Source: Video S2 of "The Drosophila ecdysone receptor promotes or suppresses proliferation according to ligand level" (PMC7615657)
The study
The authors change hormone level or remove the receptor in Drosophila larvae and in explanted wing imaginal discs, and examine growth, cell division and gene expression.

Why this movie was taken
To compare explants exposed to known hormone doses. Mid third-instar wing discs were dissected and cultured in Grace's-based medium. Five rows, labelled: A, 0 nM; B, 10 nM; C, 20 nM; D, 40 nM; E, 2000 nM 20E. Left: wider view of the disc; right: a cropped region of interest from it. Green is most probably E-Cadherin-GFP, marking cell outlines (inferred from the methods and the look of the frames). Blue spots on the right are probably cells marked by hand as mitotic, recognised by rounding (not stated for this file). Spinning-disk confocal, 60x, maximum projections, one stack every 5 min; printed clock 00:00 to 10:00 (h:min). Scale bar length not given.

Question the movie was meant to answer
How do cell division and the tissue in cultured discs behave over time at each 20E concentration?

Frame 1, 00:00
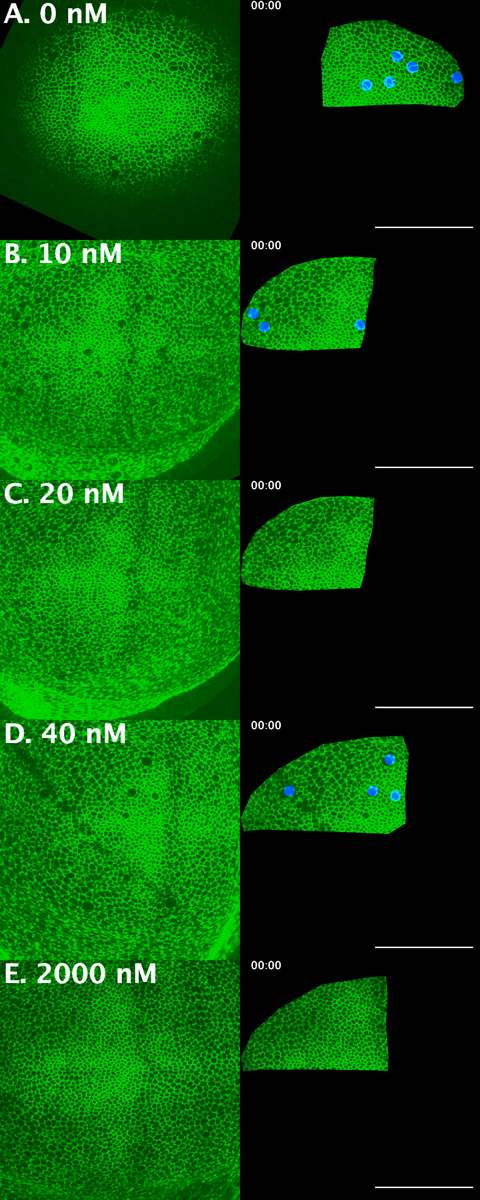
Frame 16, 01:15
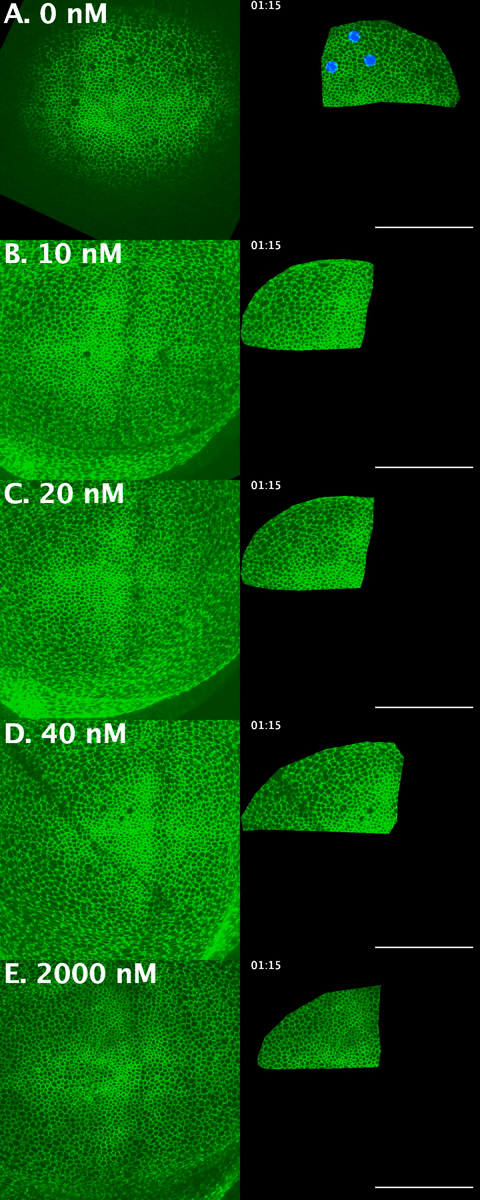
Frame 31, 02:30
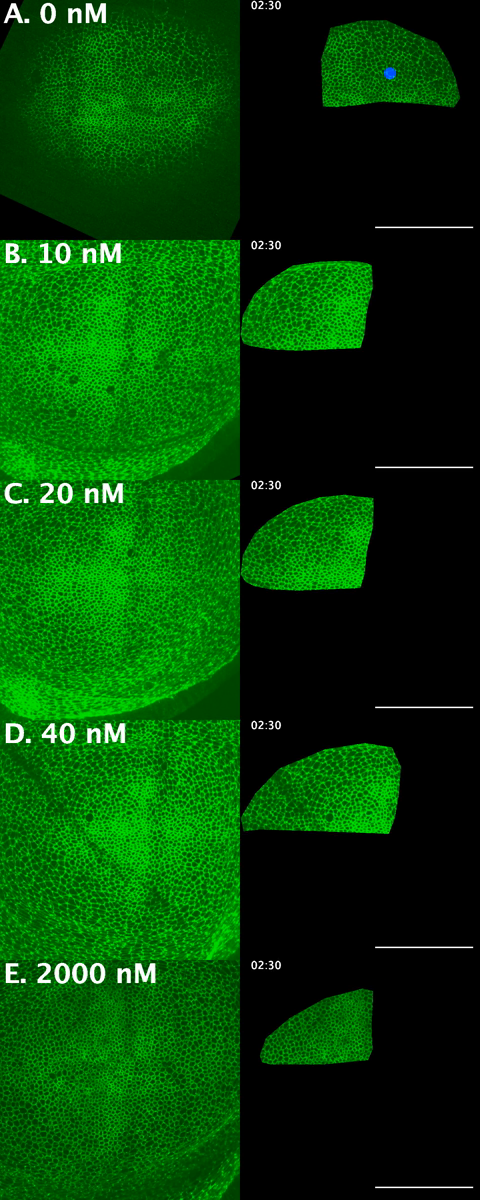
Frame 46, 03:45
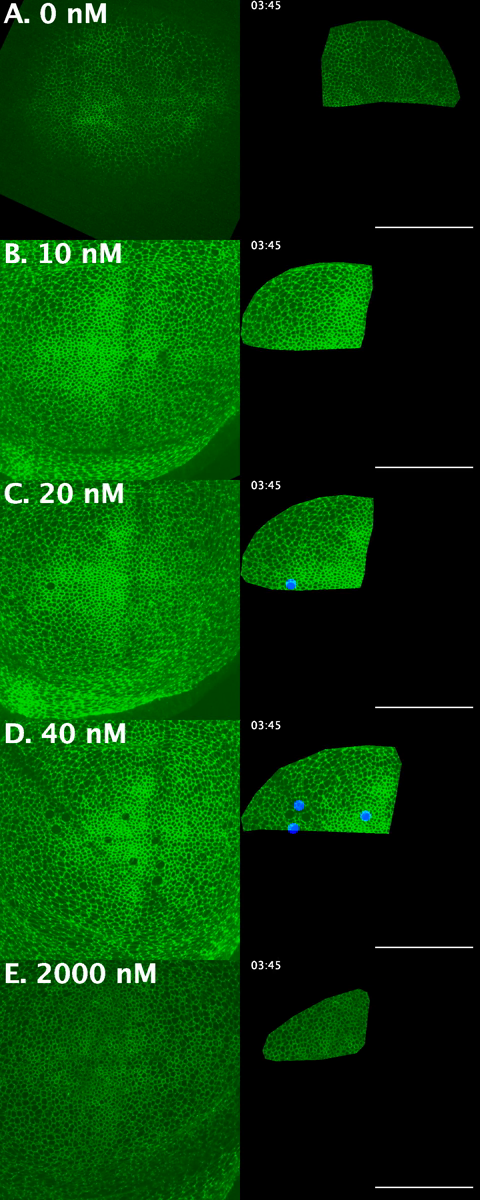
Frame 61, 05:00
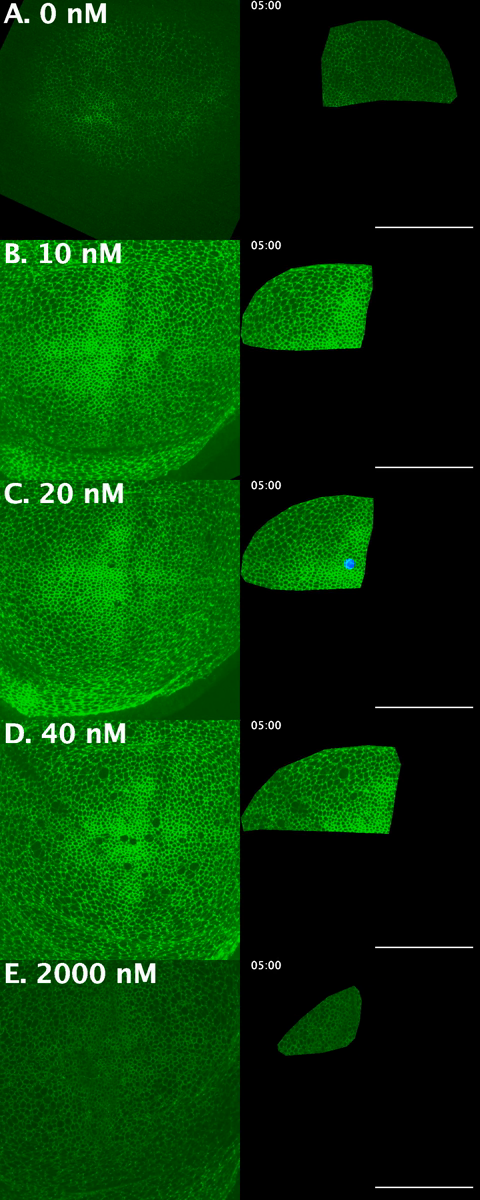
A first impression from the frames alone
Early area loss rises with dose and begins as soon as the clock starts. The 2000 nM quadrant loses about a quarter of its area by 01:15, fastest in the first half hour, and its apices shrink about 18% before holding their size. The 40 nM quadrant loses about a tenth over the same time and then stabilises. The 0, 10 and 20 nM quadrants lose 5% or less. Early EcR targets are induced within tens of minutes in other work, so myosin activation through new transcription would have to be very fast. Alternatives are hormone exposure before imaging, a rapid non-genomic 20E action, or relaxation after mounting. At 2000 nM the contraction stops long before the pouch folds, so it may be a separate early step.

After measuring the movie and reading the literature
Cultured wing discs shrink early; most at high hormone
Four of the five cultured fly wing precursors in this movie shrink during their first hour or so, a settling-in effect already described for such cultures; the one disc given a very high hormone dose shrinks most and over its whole visible surface, but with one disc per dose nobody can say that the hormone caused the early part.

The tests that would settle cause cannot be run here: there is one disc per dose, no baseline before hormone, no stated vehicle match, and no early EcR-null or myosin data. What follows is description plus inference.

The first reader saw the cropped quadrants at 2000 and 40 nM lose area early. The areas are as stated, but the quadrants are manual polygons. Tracking cell texture in the wide panels, tissue keeps 0.945 of its area at 0 nM by 01:15, 0.937 at 10, 0.995 at 20, 0.892 at 40 and 0.818 at 2000 nM. Reverse, static and synthetic controls support the tracker. Early contraction is therefore real in four of five discs, but it is not a dose series: the 20 nM disc does not shrink and two lower-dose discs do.

I then measured five matched patches in every disc. At 0, 10 and 40 nM the loss is strongest in the pouch centre. In the single 2000 nM disc it is everywhere: all four peripheral patches (0.84-0.89) lie below all sixteen in the other discs (0.93-1.05). Apex size tells a weaker story. At 01:15 it overlaps across discs, and even the non-shrinking 20 nM disc reads about 5% low. Only by 02:30 are peripheral apices at 2000 nM at or below the rest. In the 2000 nM centre, detected cells fall, so the claim that apices hold their size is unreliable. Nor does contraction stop before folding: it slows to 0.6-0.8% per 5 min, then accelerates.

The ordinary cause is in print. An E-Cad-GFP study in similar medium discards its first two hours because cells 'uniformly shrink in response to culture' (PMC8133777). Video S3 shows 0-7% loss in three discs. Against a perfect match, shrinkage here is not uniform and is absent at 20 nM. High osmolarity also shrinks early discs, and excess 20E bends them (PMC12180983).

What remains is one 2000 nM disc outside the other seven tracked. A hormone effect is plausible, since the paper reports early eversion signs in this row and EcR-dependent elongation at 18 h. Discs are mounted in medium already holding 20E, so clock zero is not hormone zero and speed does not demand non-genomic action. Chance, tilt and vehicle are equally untested.

The source figures that show these cultures (Fig. 3, S2, S3) do not plot early area. I score this as a possible new case of a known culture effect. The decisive test is 2000 nM added on the microscope after adaptation, against vehicle, in replicate wild-type and EcR-null discs.

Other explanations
- Everything, including 2000 nM, is disc variation in adaptation, osmolarity, mounting or tilt: about 45%. For: n=1 per dose, non-monotonic order, apex sizes overlapping at 01:15. PMC12180983 says too high osmolarity shrinks early third-instar discs. Against: 2000 nM (0.82) lies outside the other seven tracked discs (0.89-1.00) and differs in every peripheral patch.
- EcR-dependent genomic response begun before imaging: about 35%, the main hormone route. Discs are mounted in medium containing 20E; EcR is needed for 18 h eversion. No early EcR test.
- Rapid non-genomic 20E action: about 5%; known elsewhere (abstracts only), untested here.
- Unmatched vehicle: about 10% (overlaps the first rival); not mentioned in the Methods passages read.
- Projection, tilt and curvature: cannot be excluded even early, because tissue area falls more than apex size in the 2000 nM centre. Fine contrast falls from 31.3 to 26.7 by 01:15 and 21.2 by 02:30.
- A separate early contraction that stops long before folding: not supported; the tissue slows but never stops, then accelerates.

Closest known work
Nearest, PMC8133777 (opened): excludes the first 2 h as 'the so-called adaption phase, where cells uniformly shrink in response to culture', citing Dye et al. 2017 (not found, not read). Same: E-Cad-GFP pouch, Grace's + FBS + 20E, same window. Differs: 20 nM only. Left as new: in one 2000 nM disc the early loss is larger, spreads to the periphery and does not plateau.
PMC12180983 (opened): too high osmolarity shrinks, and too high 20E bends, early third-instar discs; no time course in passages read.
PMC11637009 (opened): 400 nM 20E used for eversion in late discs; no first-hour strain by dose found.
PMC13728232 (opened): ecdysone-treated discs, curvature inversion with basal hinge p-MRLC at 12-13 h, ROCK-dependent; apical p-MRLC unchanged. Later and in the hinge.
PMC5042436, PMC4159298 (opened): culture papers; no early dose-dependent shrinkage in passages read.
PMC8411571 (opened): 20E regulates zipper in amnioserosa; different tissue.

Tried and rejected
- ROI area as tissue area: overstates the 2000 nM loss (a check against 8, 12, 36).
- Dose monotonicity: rejected; 20 nM does not shrink, 0 and 10 nM do.
- Tracker bias: rejected by reverse, static and synthetic tests.
- My earlier use of peripheral apical shrinkage as strong evidence: narrowed after measuring the same patches in all discs; apex sizes overlap at 01:15.
- 'Apices hold their size' in the centre: unreliable because counts fall.
- Failure to plateau as unique to 2000 nM: weakened by Video S3 row A.
- Dye et al. 2017: searched, not found.

